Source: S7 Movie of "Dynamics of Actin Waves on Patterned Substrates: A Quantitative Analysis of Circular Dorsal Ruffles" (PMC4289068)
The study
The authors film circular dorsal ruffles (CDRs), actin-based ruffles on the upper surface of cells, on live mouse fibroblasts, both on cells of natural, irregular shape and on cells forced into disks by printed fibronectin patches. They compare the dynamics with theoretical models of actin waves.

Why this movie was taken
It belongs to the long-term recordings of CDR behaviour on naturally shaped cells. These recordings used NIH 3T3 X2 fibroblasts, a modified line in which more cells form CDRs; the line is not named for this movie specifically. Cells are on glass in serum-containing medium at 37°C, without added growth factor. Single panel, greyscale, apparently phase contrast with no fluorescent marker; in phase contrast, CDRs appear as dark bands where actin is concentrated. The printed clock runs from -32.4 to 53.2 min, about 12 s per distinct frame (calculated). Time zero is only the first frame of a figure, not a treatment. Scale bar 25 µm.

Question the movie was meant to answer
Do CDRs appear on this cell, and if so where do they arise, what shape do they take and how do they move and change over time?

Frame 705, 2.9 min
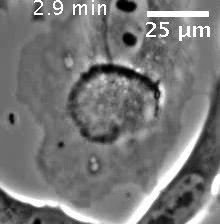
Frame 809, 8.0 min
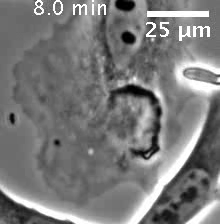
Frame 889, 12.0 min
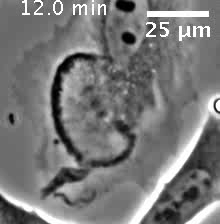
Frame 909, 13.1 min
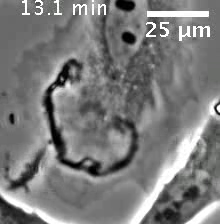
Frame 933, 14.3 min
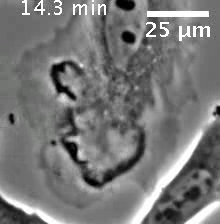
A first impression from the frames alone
Probable macropinosomes persist until the next actin front arrives, then vanish or shrink. Seen: the body beside the nucleus is present at -0.6 to 2.9 min, touches the front at 4.2 min and is not seen at 6.8 min. The distal body touches the same front at 4.2 min and is afterwards a small bright dot further in. The free-edge body (by 21.6 min, still present at 26.3 min) is gone when the wall lies over its site at 28.7 min. The distal body at 33.6-36.0 min is gone by 38.6 min as the wave nears. The body formed at about 50.2 min meets no new wave and persists to the end. Inference: a passing wave may squeeze, move inward, fuse or reopen vesicles. Ordinary maturation over 4-7 min, which matches the wave period, could mimic this, and the wall's phase halo can hide a body briefly.

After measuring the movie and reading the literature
Engulfed fluid bubbles vanish suddenly without wave contact
In one mouse fibroblast, six fluid-filled bubbles left by closing actin ruffles each vanished within about 12-24 seconds, and five of the six did so with no actin wave touching them, so contact with the wave is not what generally removes them.

Tests that cannot be run come first: there is no content or membrane marker and no z-stack, so neither sealing nor the mechanism of loss can be established. No second movie repeats the sudden loss; the one usable body elsewhere, in S5, outlasts a ruffle and fades gradually.

When a circular dorsal ruffle closes on this cell it often leaves a small phase-bright, dark-rimmed body, probably a macropinosome. The first reader suggested that the next actin wave removes these bodies. The bodies and their losses are real, but the timing does not fit contact. In four of six tracked losses the nearest wall was at least 10 um away, in one about 5 um, and in only one within 4 um, where it was receding. Bodies spent 24% of their frames within 4 um of a wall, so one loss in six there is no excess. The free-edge body, said to be gone under the wall at 28.7 min, was lost at 26.5 min, before the wall came at 28.0 min. The second distal body was lost at 38.2 min, before arrival at 39.3 min. Two small bodies found by detection vanished with the wall about 20 um off. The nuclear-side body, small body 2 and the remnant of distal body 1 all outlasted a wall beside them. The final body, offered as the no-wave case, is too young at movie end.

Two events still leave room for contact. Distal body 1 lost a lobe and moved inward while touching the wall, at nearly the same moment as the nuclear-side body vanished.

The losses are abrupt. Four of six fall to 0.15-0.29 of their brightness in one frame, against a next-largest fall of 0.72-0.88; the nuclear-side body took about two frames; the edge body's step rests on images, because its ratio is not unique. Fusion back with the plasma membrane, known as regurgitation in A431 cells, would look like this; so might fragmentation, which the edge body's two dots allow. Slow osmotic shrinkage alone fits less well.

I do not claim that loss is independent of the wave cycle. Five losses lead the next arrival by 1.15-2.25 min, a tighter spread than random timing (p = 0.006, post hoc, n = 5), though the mean lead is unremarkable (p = 0.10) and the sixth loss, about 5.6 min ahead, does not fit.

The source paper shows these bodies in Fig. 3B and S3 Fig without comment. This is a modest new case of a known kind, in one cell.

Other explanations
1. Contact with the passing wave squeezes, moves or reopens bodies (first reader). FOR: distal body 1 loses a lobe and moves inward during contact; the nuclear-side body goes just after ~1.5 min of contact; these two coincide at ~5.5-5.8 min. AGAINST: 5 of 6 losses occur with the wall ~5-23 um away; 1 of 6 near a wall against 24% exposure. ~10% as a general cause; open for those two.
2. A long-range signal ahead of the wave (calcium, tension, biochemical). FOR: five losses lead the next arrival by 2.25, 2.10, 1.55, 1.15 and 2.15 min; that spread is tighter than random loss times between wall departure/birth and next arrival (p = 0.006), though the mean lead is not unusual (p = 0.10). AGAINST: the sixth (nuclear-side) loss precedes the next arrival by ~5.6 min and was left out of that test; the test was chosen after seeing the leads, n = 5, with start times partly my choice. ~20%.
3. Gradual osmotic shrinkage. FOR: S5 body fades; some compaction before loss. AGAINST: single-frame falls to 0.15-0.29. ~12%.
4. Rapid fragmentation or tubulation. FOR: edge body leaves two dots, distal body 2 a trace. ~25%.
5. Imaging artefact. The halo inflates brightness near walls, but far from walls only the body vanishes while its surroundings stay. Frame differences show no cut at four losses; they rise near frame 762 (nuclear loss), where walls move fast. ~5%.

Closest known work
Nearest: PMC4179697 (opened at passages), review: macropinosomes in A431 cells are regurgitated extracellularly by recycling pathways. Same candidate fate; differs in cell type, and no single-event timing in the passages read. PMC5481797 (opened): white-spot macropinosomes formed on CDR collapse in phase contrast; same bodies and origin, later fate not addressed in the passages read. PMC9203271 (opened): macrophage macropinosomes shrink to 20% volume over 15 min; gradual. PMC8355319 (opened): unsealed ruffle vesicles collapse to the surface under PI3K inhibition; drug-treated macrophages. PMC4689489 (opened): fibroblast macropinosomes merge and move inward; no lifetime found. PMC9630563: abstract only. Left as new: single-step loss timed against a recurring CDR wave, six events in one cell.

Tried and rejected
Loose LoG detection was swamped by walls and halos; tightened in a check. The first tracker drifted on the nuclear body before 0.6 min and lost the distal remnant at ~7 min, a tracking failure corrected by images and fixed windows. The distal body 1 'lower lobe' window shows no fall because the surviving lobe lies inside it. The edge step is not unique by the ratio measure. A dot near (47,135) was hidden by walls and not used. No lasting body followed the -24 to -20 min closures in the crop examined. The loss-before-wave timing was tested post hoc and is not claimed. Ages (3.2-8.7 min) depend on the first clear frame.

